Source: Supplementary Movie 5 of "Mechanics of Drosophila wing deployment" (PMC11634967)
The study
The authors combine imaging, mechanical tests and modelling to study how the folded wings of Drosophila melanogaster open after the adult leaves the pupal case. This includes wing structure, movement, internal pressure and material properties.

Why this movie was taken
It is the in vivo pressure recording. A newly emerged fly (wild-type Oregon-R is the stock used for this type of experiment) is placed on a CO2 pad, and its scutellum, the thoracic region between the two wings, is punctured with an oil-filled glass capillary connected to a pressure sensor. The CO2 pad is then removed and the fly is filmed. The file opens with a title card. The view is greyscale, without fluorescent markers, from above; the capillary comes in from the right. The inset plots fly pressure minus atmospheric pressure (kPa) against time (min); the grey dot marks the end of the plotted trace. A clock in minutes is printed at top left, and the inset time axis runs from 0 to 40 min. Scale bar 1 mm.

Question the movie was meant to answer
What is the internal pressure of the fly over time, and how does it relate to the state of the wings?

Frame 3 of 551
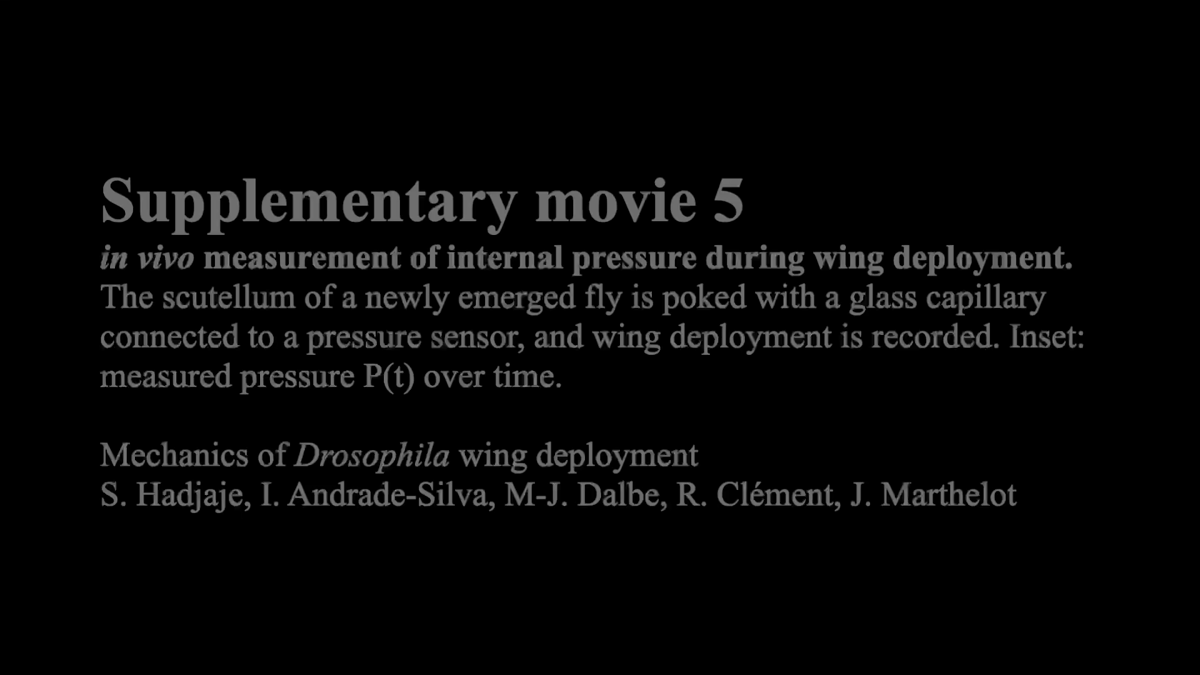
A newly emerged fly must turn two compactly folded wings into flat, stiff blades, and it does this hydraulically. Each young wing is a bag of two epithelial sheets covered by thin, still-soft cuticle, with veins and the space between the sheets open to the haemolymph of the thorax. From other work, the fly swallows air with its cibarial pump and contracts its abdominal muscles, which raises body pressure and drives haemolymph into the wings. Neurons that release bursicon help trigger this behaviour and the later tanning of the cuticle; the wing epithelial cells are subsequently lost, and the dorsal and ventral cuticles bond into one blade.

Because insect circulation is open, a capillary in the scutellum should report a pressure close to that available at the wing bases, though flow resistance in the wing could make the pressure inside it lag. The experiment asks when the fly raises this pressure, how far, and whether the wings unfold in step with it. Puncture and CO2 anaesthesia could themselves delay the behaviour.

The fly's present state cannot be judged: only the title card is visible, with neither animal nor pressure trace. Folded wings and low pressure are my expectation for the start, not yet an observation.

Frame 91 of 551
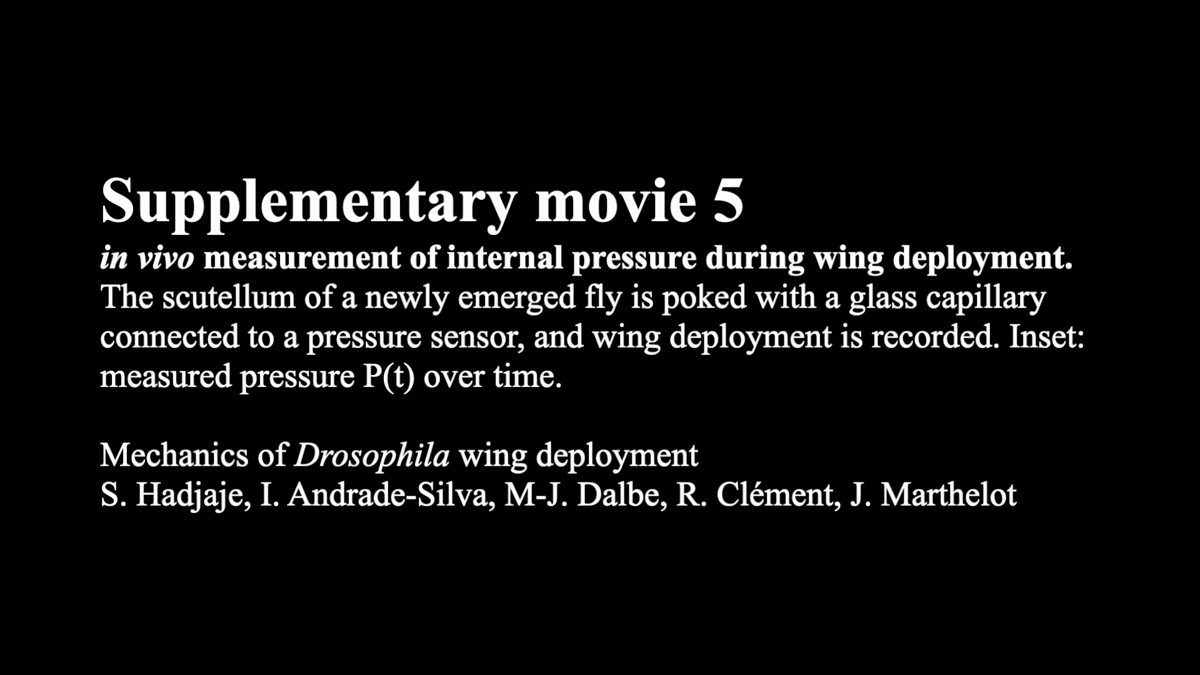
The fly's physiology is still unobserved: the title card remains through this interval, with no animal, clock or pressure trace, so no biological time can be assigned to it and the expectation of folded wings and low starting pressure is neither supported nor weakened.

When the recording begins, the most telling evidence will be the order of events. If haemolymph pressure drives unfolding, the fly should raise its pressure before or as the wings open. If pressure climbs well before the wings move, the folded cuticle or the narrow flow paths into the wing probably resist opening; if the wings open at a steady low pressure, softening of the cuticle or release of the folds would matter more. Whether pressure then falls or persists after the wings are flat would show whether the fly keeps pressurising them while the blade is still soft.

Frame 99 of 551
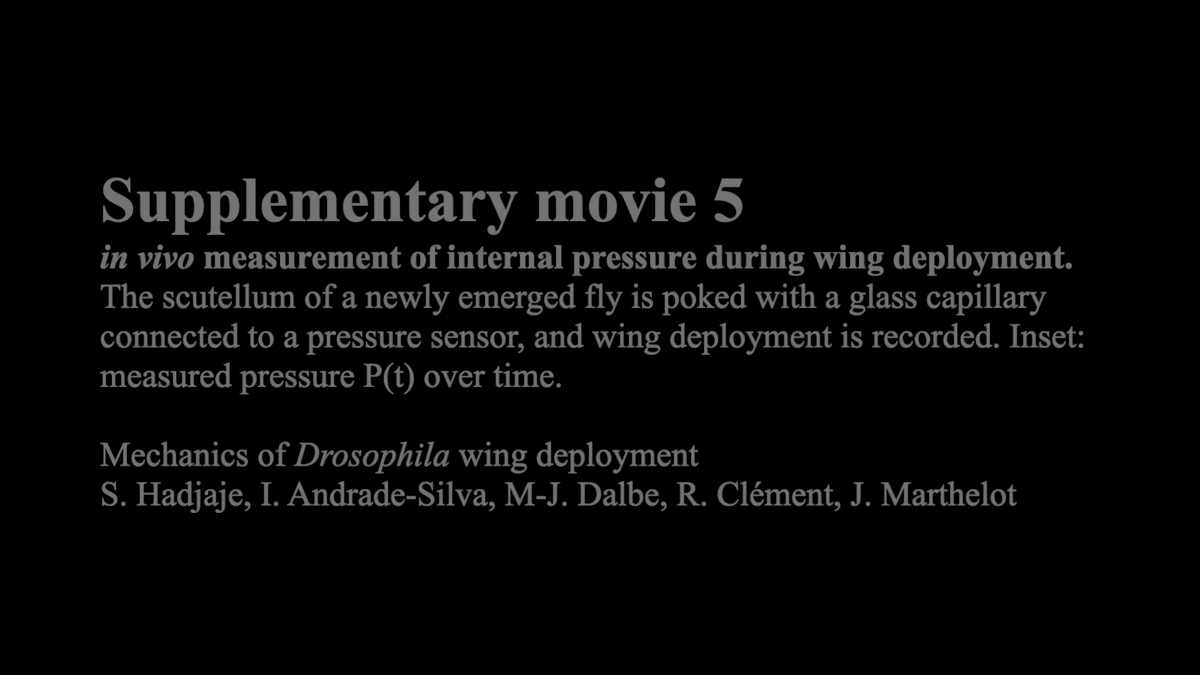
The fly still gives no evidence of its state: only the title card is fading out, with no animal, clock or pressure trace yet, so neither wing folding nor body pressure can be read and no biological time has passed.

When the fly does appear, its baseline will need careful reading. A low starting pressure could mean that it has not yet begun swallowing air and contracting its abdomen, but CO2 carried over from the pad could also be suppressing those muscles, and haemolymph leaking around the capillary could lower the reading. A later rise with the capillary still in place would show that the puncture holds pressure well enough for the fly to build it up. Short, repeated pressure peaks would probably point to muscle contractions, whereas a slow climb in the baseline would fit gradual filling of the gut with air; neither has been observed so far.

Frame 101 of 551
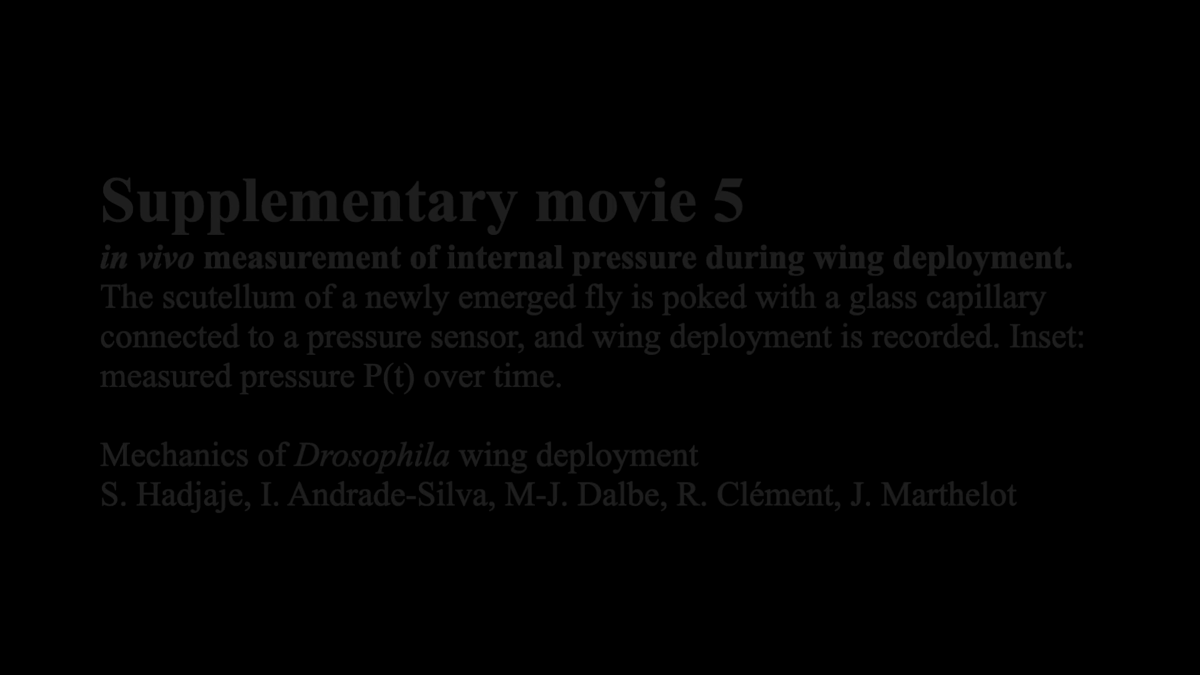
The fly remains unobserved: the title card has almost finished fading, and no animal, clock or pressure trace has appeared, so wing folding and body pressure still cannot be read and none of the earlier expectations has been tested.

One further point will matter once the fly is in view. Pressure and wing shape need not track each other one to one. Soft young cuticle may unfold easily at first and then resist as the blade is stretched flat, so the same haemolymph pressure could produce fast opening early and little change later. Wing tissue can also yield slowly under steady load, in which case the wings would probably keep spreading after the fly's pressure has levelled off. Comparing the speed of opening with the pressure at that moment will therefore say more than the peak pressure alone.

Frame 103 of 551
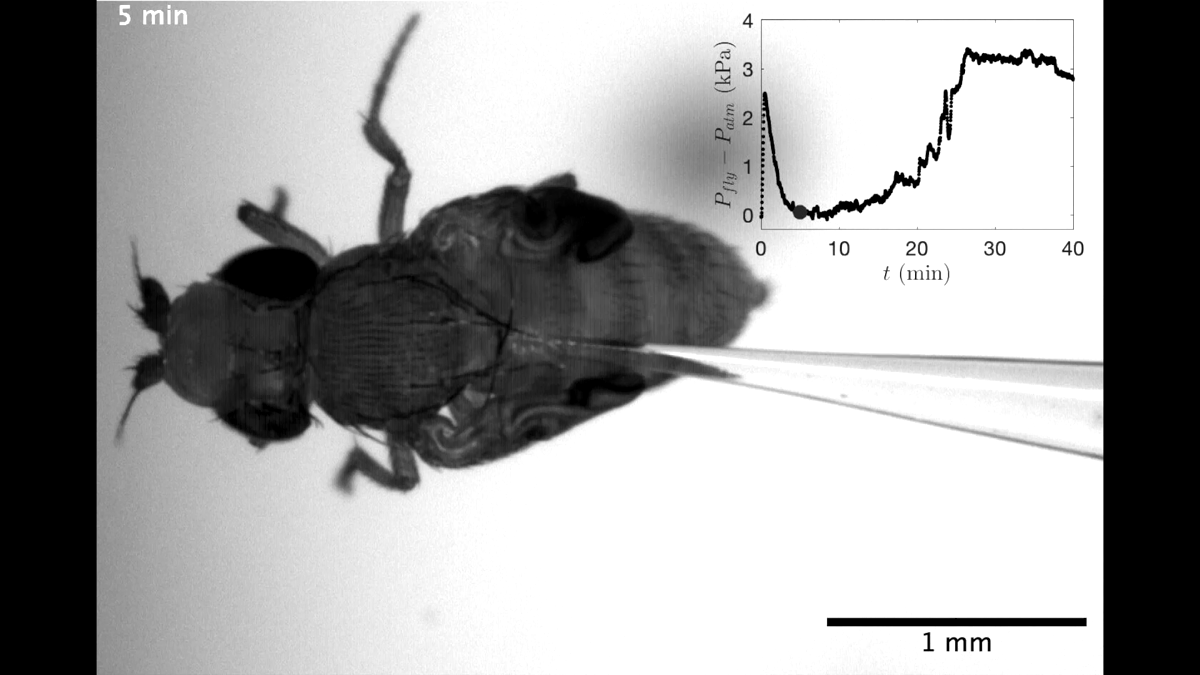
The fly has not yet begun to inflate its wings: at 5 min both are still compact, tightly pleated pads beside the abdomen, and body pressure, marked by the dot, is within about 0.1 kPa of atmospheric. This supports the expected folded, low-pressure start. The fly probably has little air in its gut and relaxed abdominal muscles, perhaps still recovering from CO2, although a leak at the scutellum could also lower the reading.

The earlier reading, a spike to about 2.5 kPa decaying over some 4 min, is probably from inserting the capillary, with oil and haemolymph equilibrating, though a struggling contraction is possible. Whatever its source, it left the wings folded.

The inset already shows the whole recording, so the dot marks the present rather than the trace's end. Pressure will creep up after about 10 min, climb in steps and hold near 3.2 kPa from about 26 min, so the puncture does not prevent pressurisation. Wing opening must still be matched to it.

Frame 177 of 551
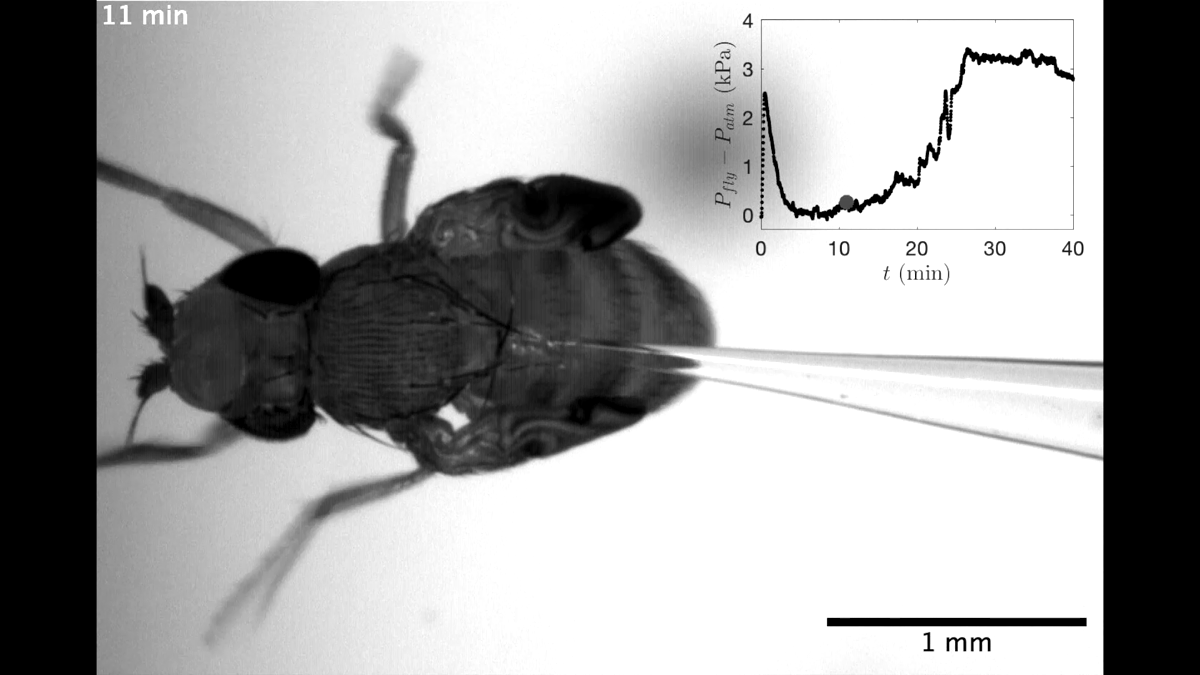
The fly is now active but has barely pressurised itself, so its wings stay folded. Its legs wave throughout the interval, showing that the motor system has recovered from CO2 at least in part, so anaesthesia alone no longer explains the low pressure.

Between 10 and 11 min the abdomen changes shape: it shortens by about 0.2 mm and becomes blunter, with its pointed tip no longer visible from above. Abdominal muscles have probably contracted, perhaps also curling the tip downward. This could be the start of the expansion posture or just a passing movement. Pressure at 11 min is only about 0.2–0.3 kPa, within the range of its recent fluctuations, so the contraction has not yet raised haemolymph pressure much. The gut may still hold too little air for the abdomen to squeeze against effectively.

Both wings keep their pleats. One pad sits slightly farther from the body, more likely pushed or tilted by the reshaped abdomen than inflated.

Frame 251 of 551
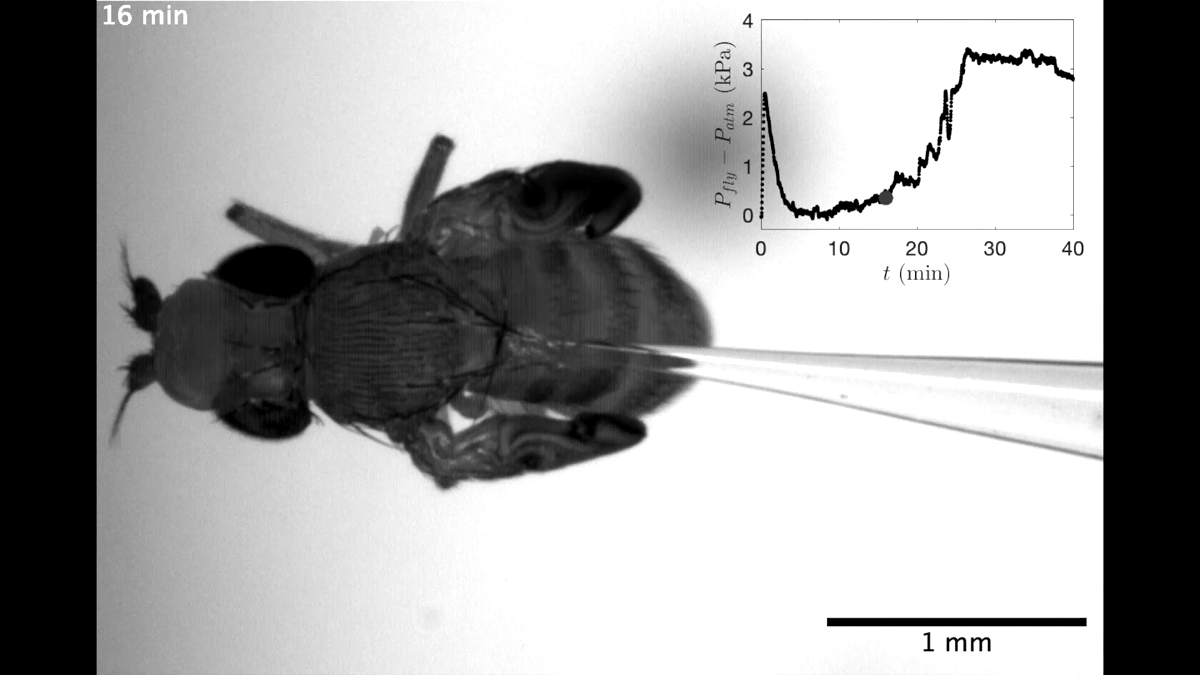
The fly is still priming its hydraulic system, and its wings have not begun to unfold. Body pressure wavers between about 0.2 and 0.4 kPa and stands near 0.35 kPa at 16 min, roughly a tenth of the later plateau. Both pads keep their length and pleats. They shift outward and back as the abdomen moves, so the gaps beside it reflect posture, not filling.

The abdomen lengthens by about 0.1 mm and swings sideways at 13–14 min, then shortens again by 15 min. The shortening seen earlier was therefore not yet a sustained expansion posture. The legs also alternate between folding and waving, so activity comes in bouts. Pressure is lowest with the abdomen extended at 14 min and higher once it shortens, which fits muscular squeezing, but the 11 and 13 min readings are alike despite different abdominal shapes, so the link is weak.

The slow baseline rise probably reflects air swallowing and gradually increasing abdominal muscle tone, though neither is directly visible.

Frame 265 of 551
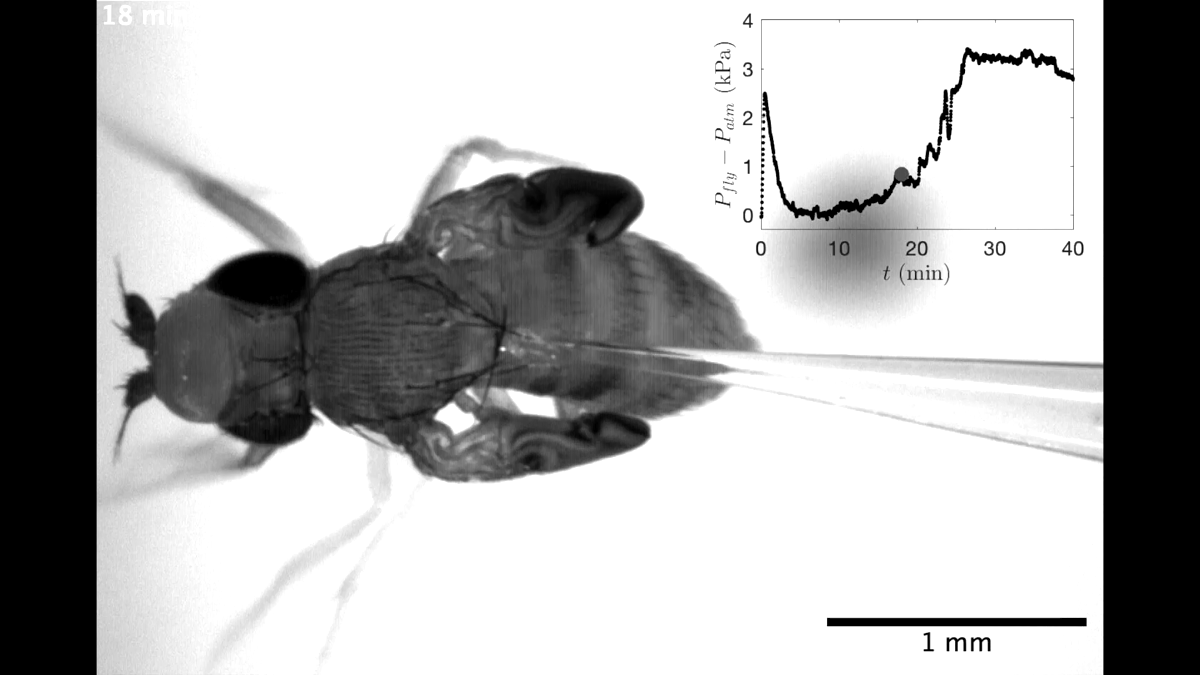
The fly has roughly doubled its body pressure, the first clear step above its earlier drift, yet the wings have not deployed. The marker stays near 0.4 kPa at 17 min and reaches about 0.8 kPa at 18 min, while both pads keep their length and tight distal pleats. About a quarter of the later plateau pressure is evidently not enough, over this brief time, to unfold the wings.

The head changes most. At 17 min the pale, soft bulge between the eyes and antennae has flattened, so that the face projects only about 0.2 mm ahead of the eye instead of 0.3 mm, and by 18 min it bulges fully again. Head muscles have probably drawn in the ptilinum or soft face for a moment and then let it refill, although a nod of the head may add to the change. Because the bulge goes and returns while pressure never falls, body pressure alone does not set its shape.

The abdomen lengthens by 0.15–0.2 mm by 17 min with little pressure change and keeps that length as pressure rises, so a long abdomen does not have to mean low pressure. Swallowed air, or muscle tension that does not shorten the abdomen, could be raising the pressure; neither is visible directly. The legs are blurred in both positions, so they are still waving.

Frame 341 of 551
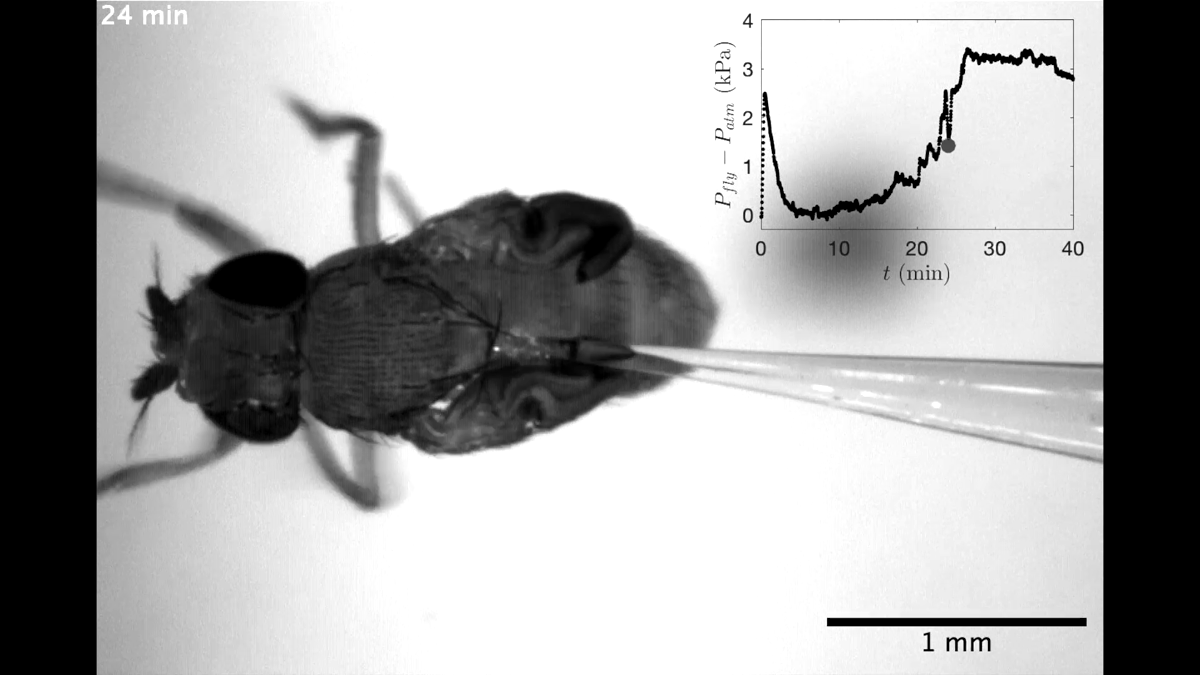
The fly is now driving its body pressure up in steps, but the wings are still folded. The marker stays at 0.7–0.8 kPa until 21 min, then reads 1.1 kPa at 22 min and about 1.4 kPa at 23 and 24 min. The plotted trace has a narrow peak near 2.5 kPa and a dip to about 1.6 kPa close to 24 min, but the marker follows the trace about a minute late: it reaches each step after the curve does. So it is uncertain whether the peak has already occurred in this fly or is just coming. A rise and fall that quick would suit abdominal muscles squeezing and relaxing on top of a gut slowly filling with air; a brief leak could also cause the dip. The abdomen shortens by about 0.1 mm by 21 min, before the rise, and a little more by 24 min, which fits squeezing.

The soft bulge of the face, full until 21 min, shrinks at 22 min and is flat at 23–24 min, its projection ahead of the eye falling from 0.3 to 0.2 mm while body pressure doubles. Pressure alone would push it out, so head muscles probably hold it in, with some head tilt possible.

At 23 min one wing swings in over the abdomen, and by 24 min the other has moved in slightly. Both keep their pleats, so the hinges have rotated, perhaps through thoracic muscles or a leg's push, without the blades unfolding.

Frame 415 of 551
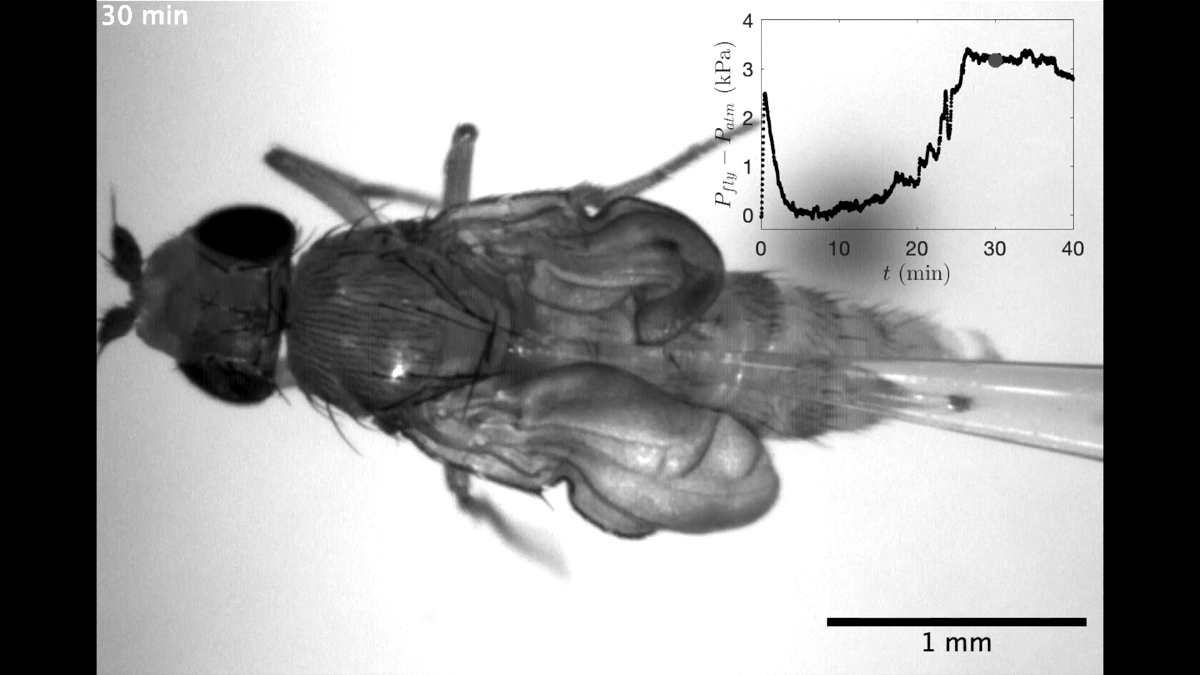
The fly has now begun to deploy its wings, and it does so at high, sustained body pressure. The marker climbs from about 1.4 to 2.9 kPa between 24 and 27 min while the pleats hold and the pads swing in parallel to the body. It reaches about 3.3 kPa at 28 min, when both pads first lengthen clearly, by 0.15–0.2 mm, and stays near 3.2–3.4 kPa as they open. The marker lags the trace by about a minute, so wing opening begins between the moment the plateau is reached and some two minutes after.

The abdomen moves as this happens. It stretches by about 0.3 mm or more with its tip pushed out at 26 min, draws back at 27 min, then lengthens abruptly by roughly 0.7 mm at 28 min and stays long, partly perhaps by uncurling. The 26 min stretch looks like a first attempt. At 28 min the head also moves off the thorax and the face, held flat until then, projects again by nearly 0.1 mm, so several soft parts of the body extend together. The thoracic surface smooths and its side bristles stand out, so the soft body cuticle is probably expanding too. High pressure clearly does not require a shortened abdomen.

By 30 min one wing has swollen, lost most of its pleats and become more translucent, as stretching and fewer overlapping layers would explain. Its partner lags. In an undisturbed tethered fly from the same study the two wings open nearly together, so the lag probably reflects local fold or flow resistance, handling or contact with the body.

